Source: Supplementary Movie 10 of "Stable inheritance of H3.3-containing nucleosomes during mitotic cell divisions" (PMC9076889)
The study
The authors tag the histones H3.1 and H3.3 with SNAP at their endogenous genes in mouse embryonic stem (ES) cells, label the protein already present with a fluorescent dye, and follow this old (parental) histone in single living cells during cell cycle progression. They compare wild-type cells with cells mutant for replisome components or histone chaperones.

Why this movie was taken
It is the wild-type control in the set testing Pole3 KO, Pole4 KO and Mcm2-2A mutants. The cells are E14 mouse ES cells expressing H3.3-SNAP. Red is TMR, given as a 30 min pulse and washed out at least 4 h before filming, so it reports H3.3-SNAP made before the wash and not newly made H3.3. There is one panel and no second marker. Spinning-disk imaging; each frame is a maximum projection of a z-series at 3 µm steps over 21 µm, with frames stated to be 20 min apart. The file has 37 frames and no printed clock. Scale bar 10 µm.

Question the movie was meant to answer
In wild-type cells, what happens to the amount and distribution of old H3.3 as a cell progresses through its cycle?

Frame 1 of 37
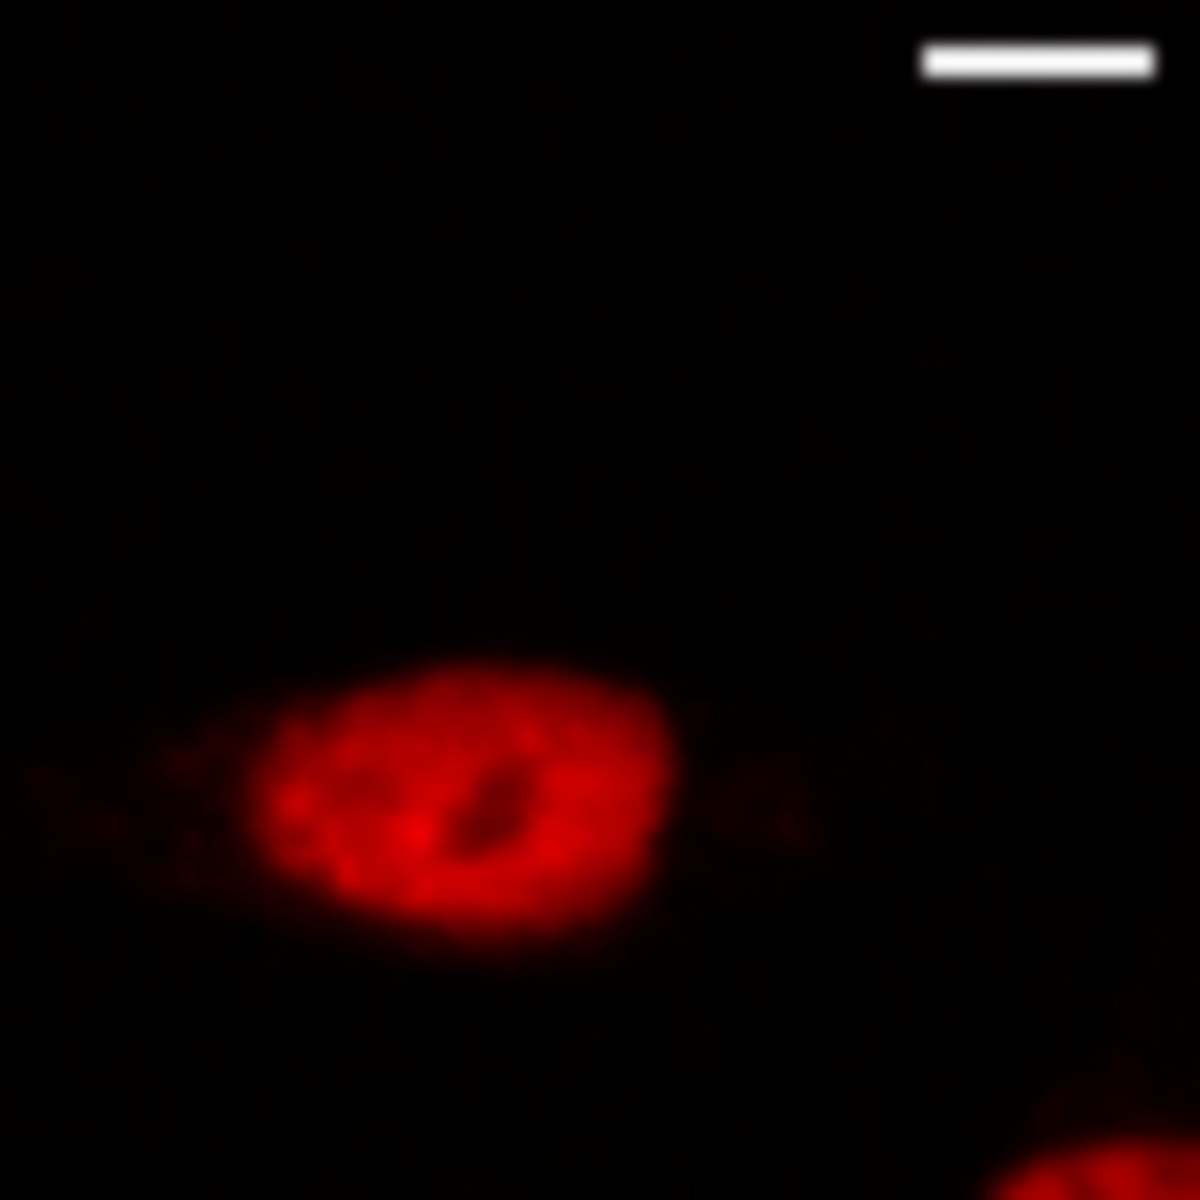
This mouse ES cell is in interphase and holds its stock of old H3.3 in chromatin throughout the nucleus. TMR-labelled H3.3-SNAP fills an oval nucleus about 18 by 12 µm, finely uneven and without condensed chromosomes. The dark gap inside is most likely a nucleolus, where chromatin is sparse. The very faint haze on either side probably lies in cytoplasm, either as a little soluble labelled protein or residual dye, so nearly all the old histone is nuclear. A second labelled nucleus sits at the edge of the field.

H3.3 is the replacement variant: in other work, HIRA and DAXX–ATRX deposit it throughout the cell cycle, at active genes and regulatory elements and at repeats and telomeres respectively. At replication forks, parental H3–H4 is displaced and handed back to the two daughter strands, with Mcm2 favouring the lagging strand and Pole3–Pole4 the leading strand. Because the dye was washed out, new H3.3 is invisible, so label can only be kept, lost through eviction and degradation, or shared between daughters at mitosis; bleaching would mimic loss. This wild-type cell sets that baseline for the mutants. With no replication marker, I cannot tell G1, S and G2 apart here.

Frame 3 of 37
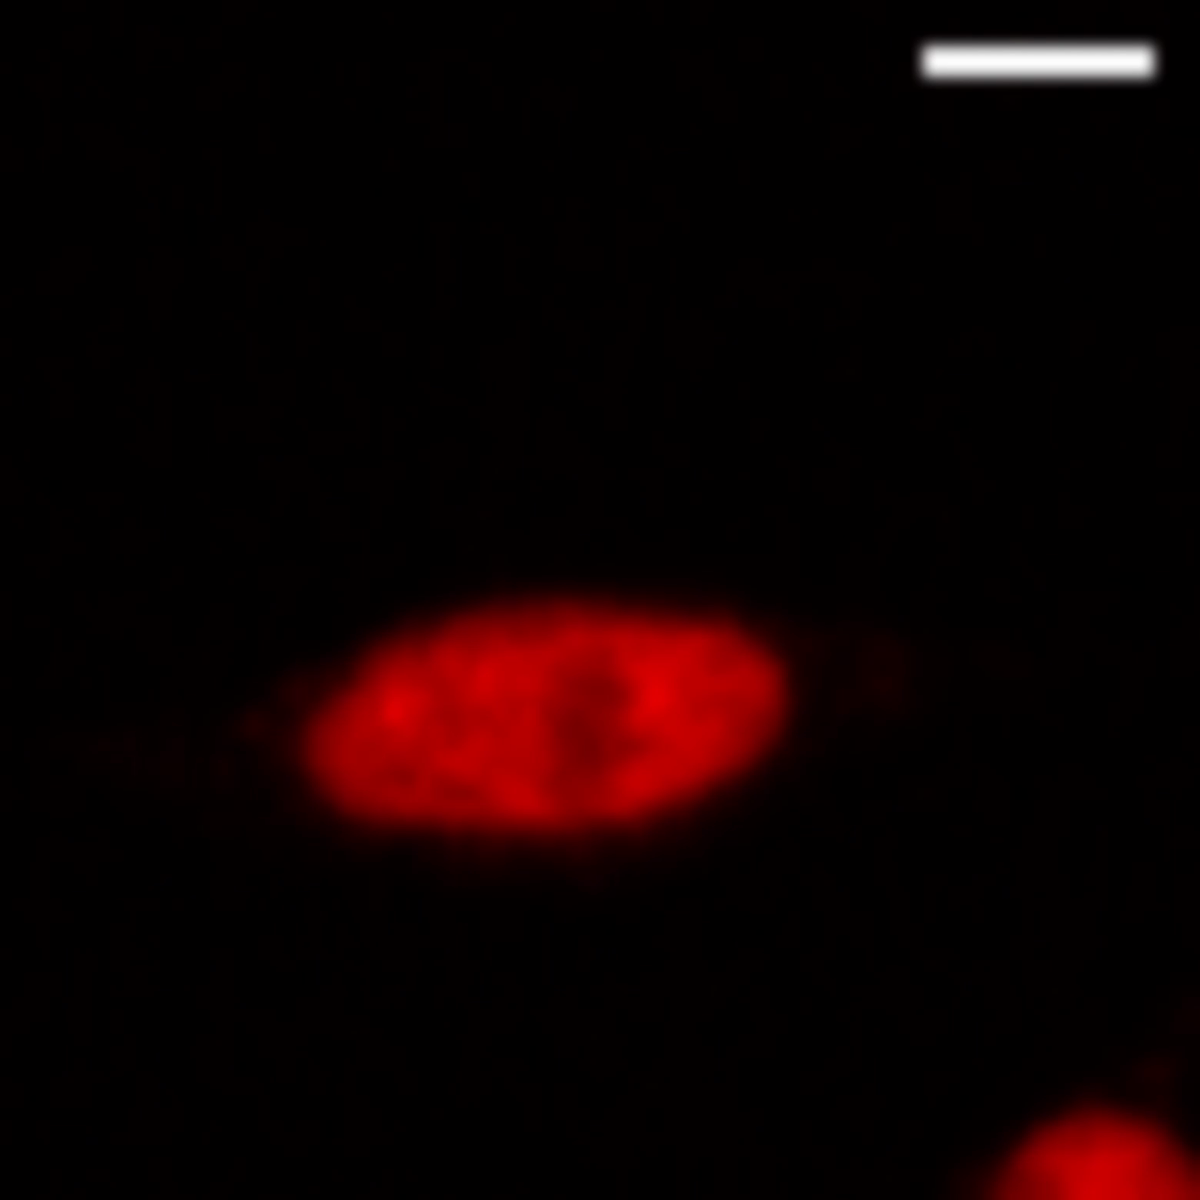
The cell is still in interphase and has kept its old H3.3 while its nucleus moved and changed shape. Over about 40 min the nucleus shifted roughly 5 µm and stretched from about 18 by 12 to 20 by 10 µm, so its projected area hardly changed. This looks like reshaping rather than growth: the cell is probably crawling or re-spreading, with actomyosin and microtubules pulling on the nucleus. ES cell nuclei are known to be soft, being poor in lamin A/C. The faint haze still extends from both ends of the long axis, which fits a spread, elongated cell.

The TMR label is about as strong as before, with no condensation, so eviction and degradation of old H3.3 are too slow to see here. The probable nucleolus now looks broader and less sharp, most likely because the nucleus turned and labelled chromatin overlies it in the projection. None of this identifies the cell cycle stage.

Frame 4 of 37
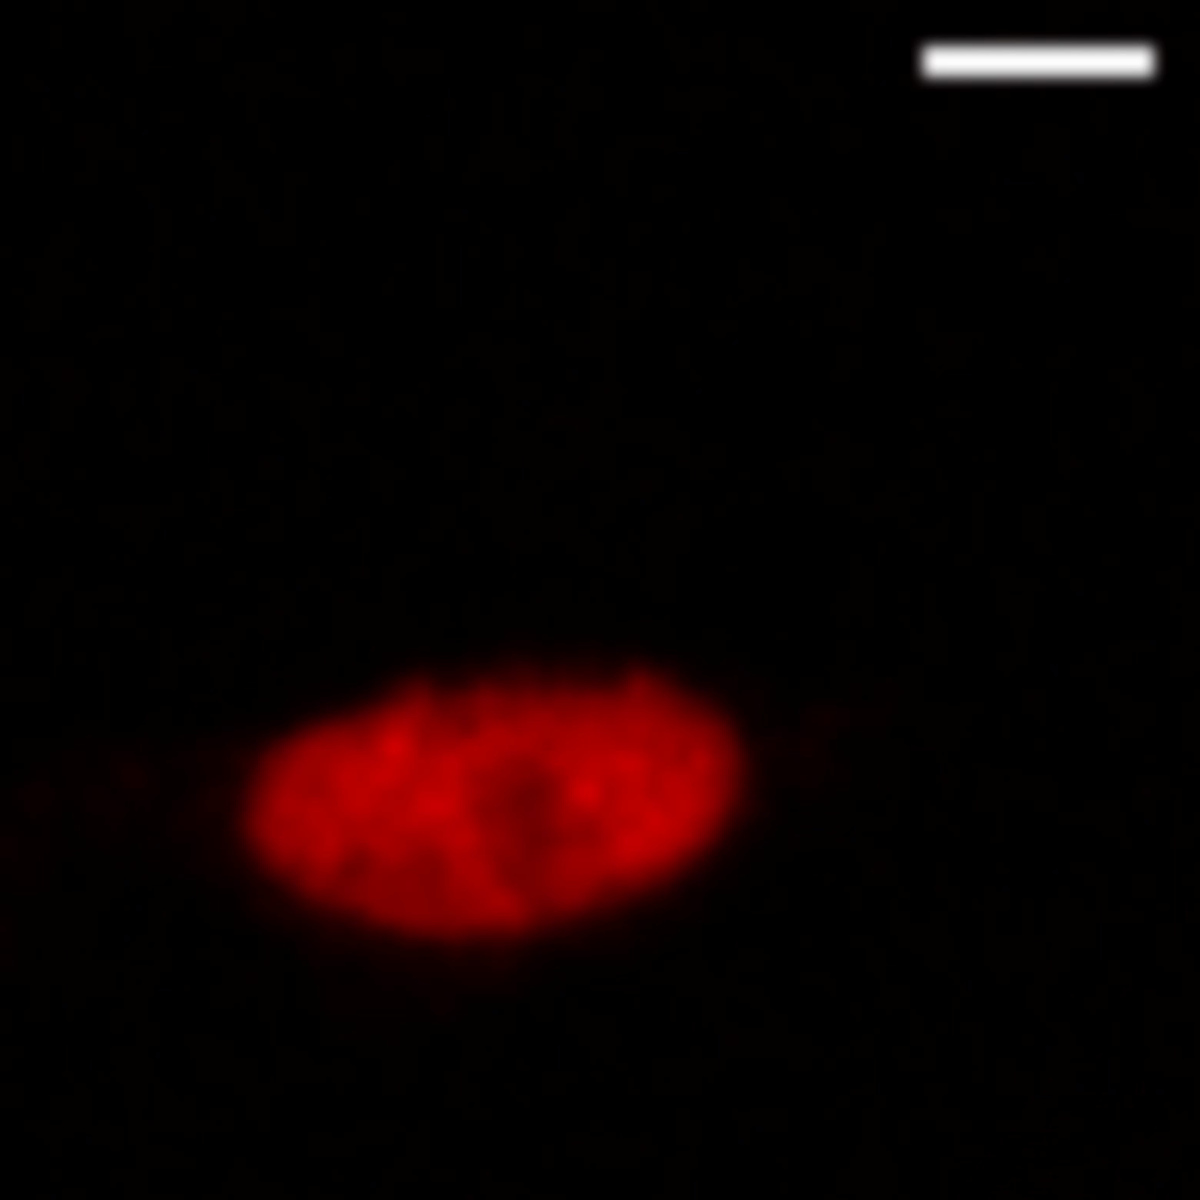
The cell remains in interphase and keeps its old H3.3 in the nucleus. TMR looks slightly dimmer while the projected nucleus has broadened, from about 10 to 11.5 µm across at nearly the same length. The same labelled histones spread over a somewhat larger nuclear outline would look dimmer, as would bleaching or a small focus change, so this is not evidence of eviction. The broadening may be flattening, rotation or real growth, and a projection cannot separate these.

Chromatin keeps its broad layout: the probable nucleolus persists beside a brighter patch of H3.3, with no condensation into chromosomes. The small bumps along one edge are probably nuclear deformation.

The nucleus also shifted about 4.5 µm, and the neighbouring nucleus left the field, as it would if carried by the same displacement. Shared movement of colony or stage could therefore explain this shift, which makes my earlier suggestion of a crawling cell less secure.

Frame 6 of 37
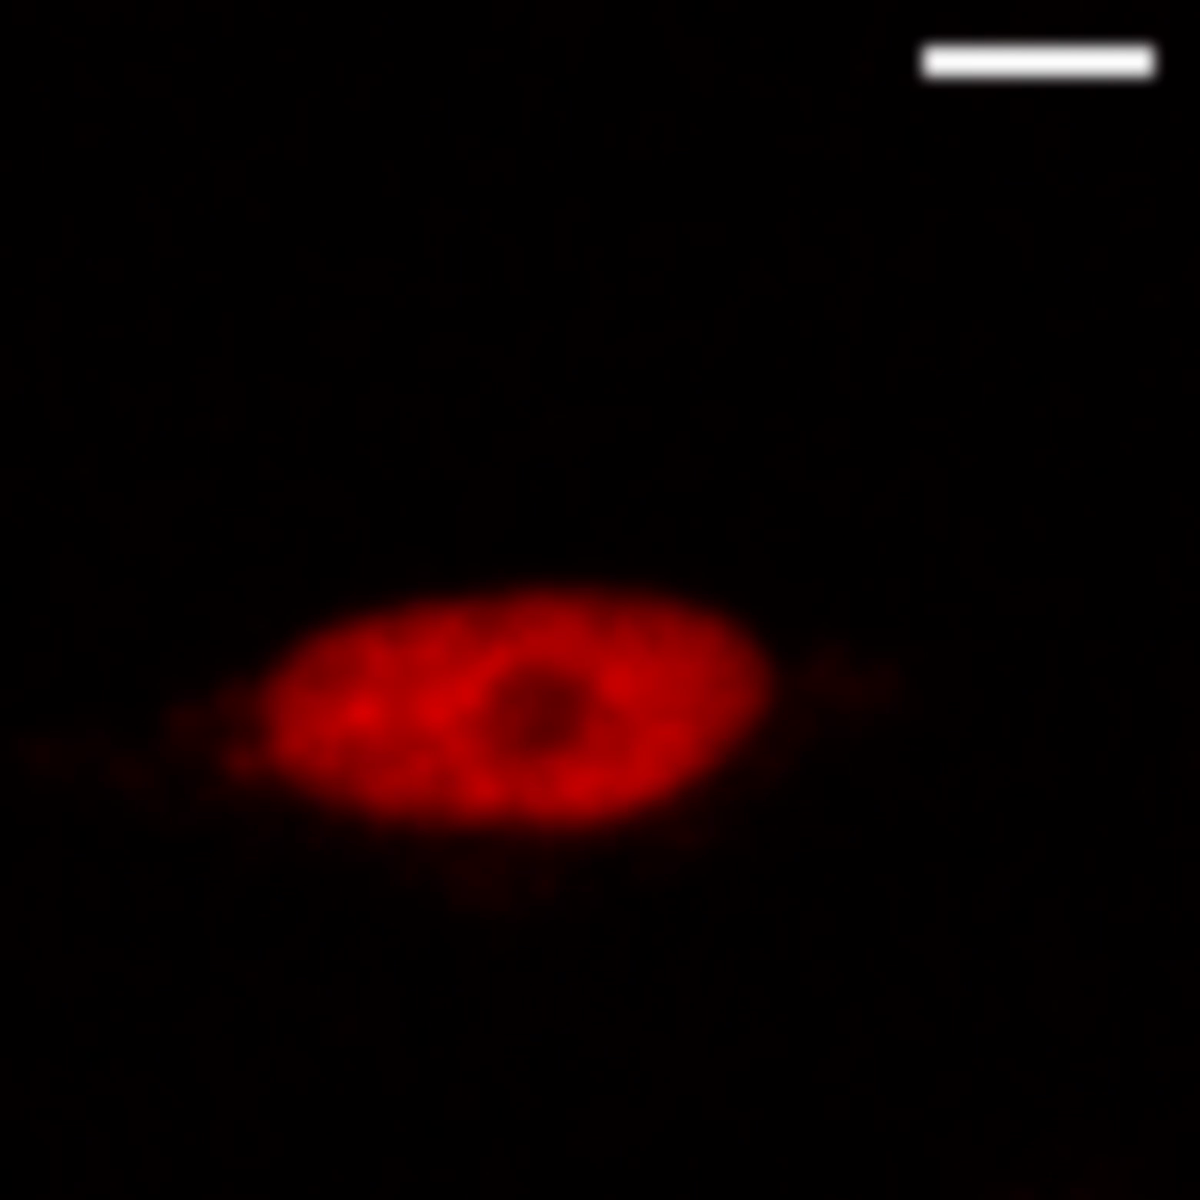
The cell is still in interphase, and its old H3.3 stays in chromatin with no detectable net loss over about 40 min. TMR recovered within 20 min as the nuclear outline shrank, then dimmed again to about its previous level as the nucleus lengthened to roughly 22 by 10 µm. Brightness thus moved opposite to projected area in both steps, while the signal summed over the nucleus changed by only a few percent. Washed-out label cannot be replaced, so eviction or bleaching cannot explain a dip that reverses; nuclear turning, reshaping or focus fits better, and growth is not established.

The probable nucleolus now appears as a rounder, darker gap about 4.5 µm wide, ringed by H3.3-rich chromatin. A turned nucleus with less chromatin over the nucleolus would look like this, though nucleolar growth or fusion is possible. The patchy haze at the nuclear ends remains very faint.

The nucleus moved out and largely back along its long axis. A neighbour appeared, then nearly left as this nucleus moved the opposite way, so shared displacement cannot explain all the movement; cells are probably shifting independently too.

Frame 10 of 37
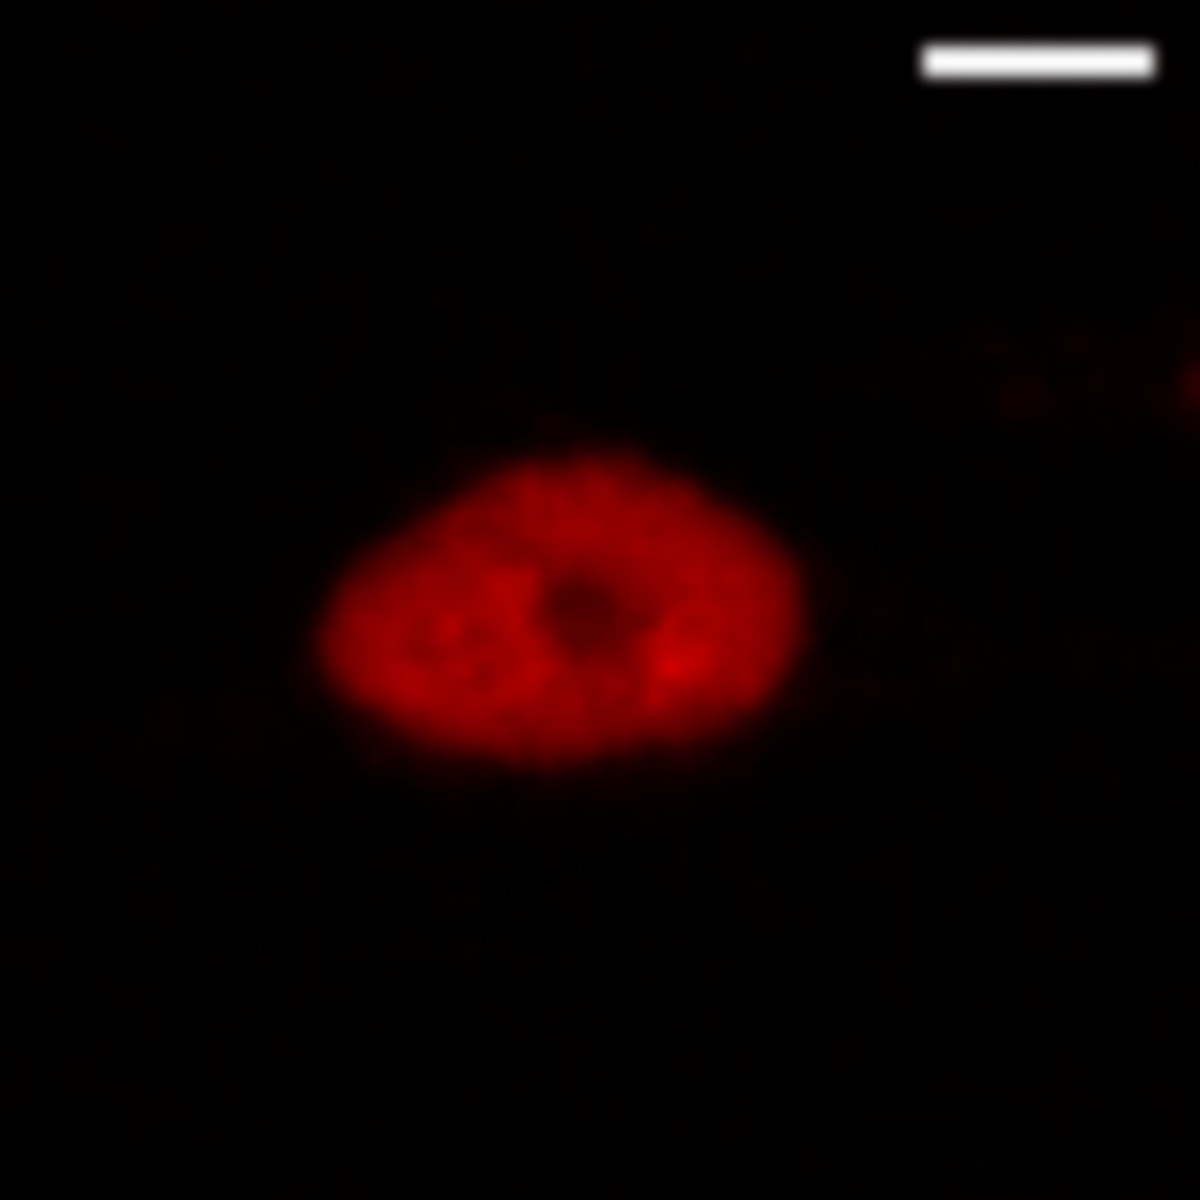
The cell is still in interphase, and its nucleus is now probably enlarging while it holds its old H3.3. Over about 80 min the nucleus widened from about 10 to 13 µm, mostly within one 20 min step, while shortening only slightly to about 21 µm, so its projected area rose by roughly an eighth. Unlike the brief broadening earlier, this has lasted three frames, so growth deserves more weight. Flattening or rotation could still explain it.

TMR is about a tenth dimmer and more even, but the signal summed over the nucleus is unchanged, as expected if a fixed stock of H3.3 is spread through a larger outline. In other work, nuclei grow through interphase and replication mixes parental with new, here unlabelled, histones. S phase would fit, but nothing here marks replication. The steady sum leaves little room for bleaching or eviction, though a maximum projection is only a rough measure of the total.

The probable nucleolus varies in outline and now looks smaller beside a bright H3.3 patch, most likely turning or chromatin rearrangement. There is no sign of mitotic condensation.

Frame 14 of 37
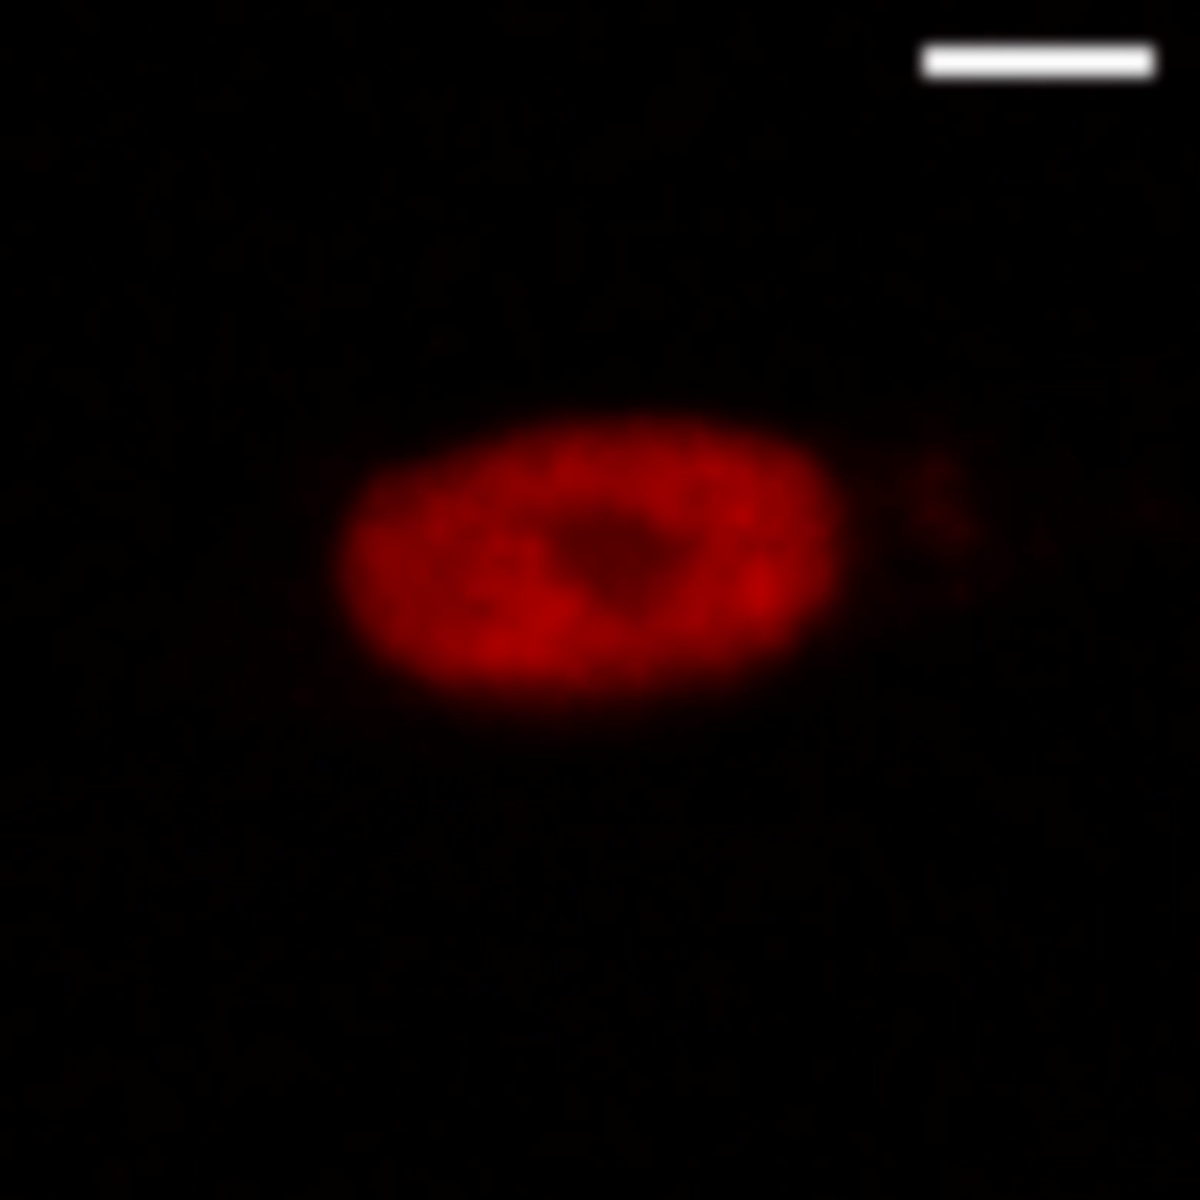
The cell stays in interphase, keeping most of its old H3.3 in chromatin while its soft nucleus goes on deforming. The nucleus widened to about 14.5 µm within 20 min, then narrowed to 12 µm, lengthening to about 23 µm before shortening to 21.5 µm. Its projected area is back near the starting value, so the steady enlargement I inferred has not continued, though the nucleus remains larger than 160 min ago. Net growth is still possible, but turning and flattening clearly contribute.

TMR dimmed as the outline spread and partly recovered as it shrank, so much of that dip cannot be eviction. A slight net dimming may reflect slow turnover or bleaching. Small pointed bumps on the nuclear edge each last one frame, probably local cytoskeletal tugging. A labelled spot comes and goes within the probable nucleolus, most likely chromatin above or beside it in the projection. Faint puncta outside one nuclear end could be residual dye in vesicles. S phase remains unproven.

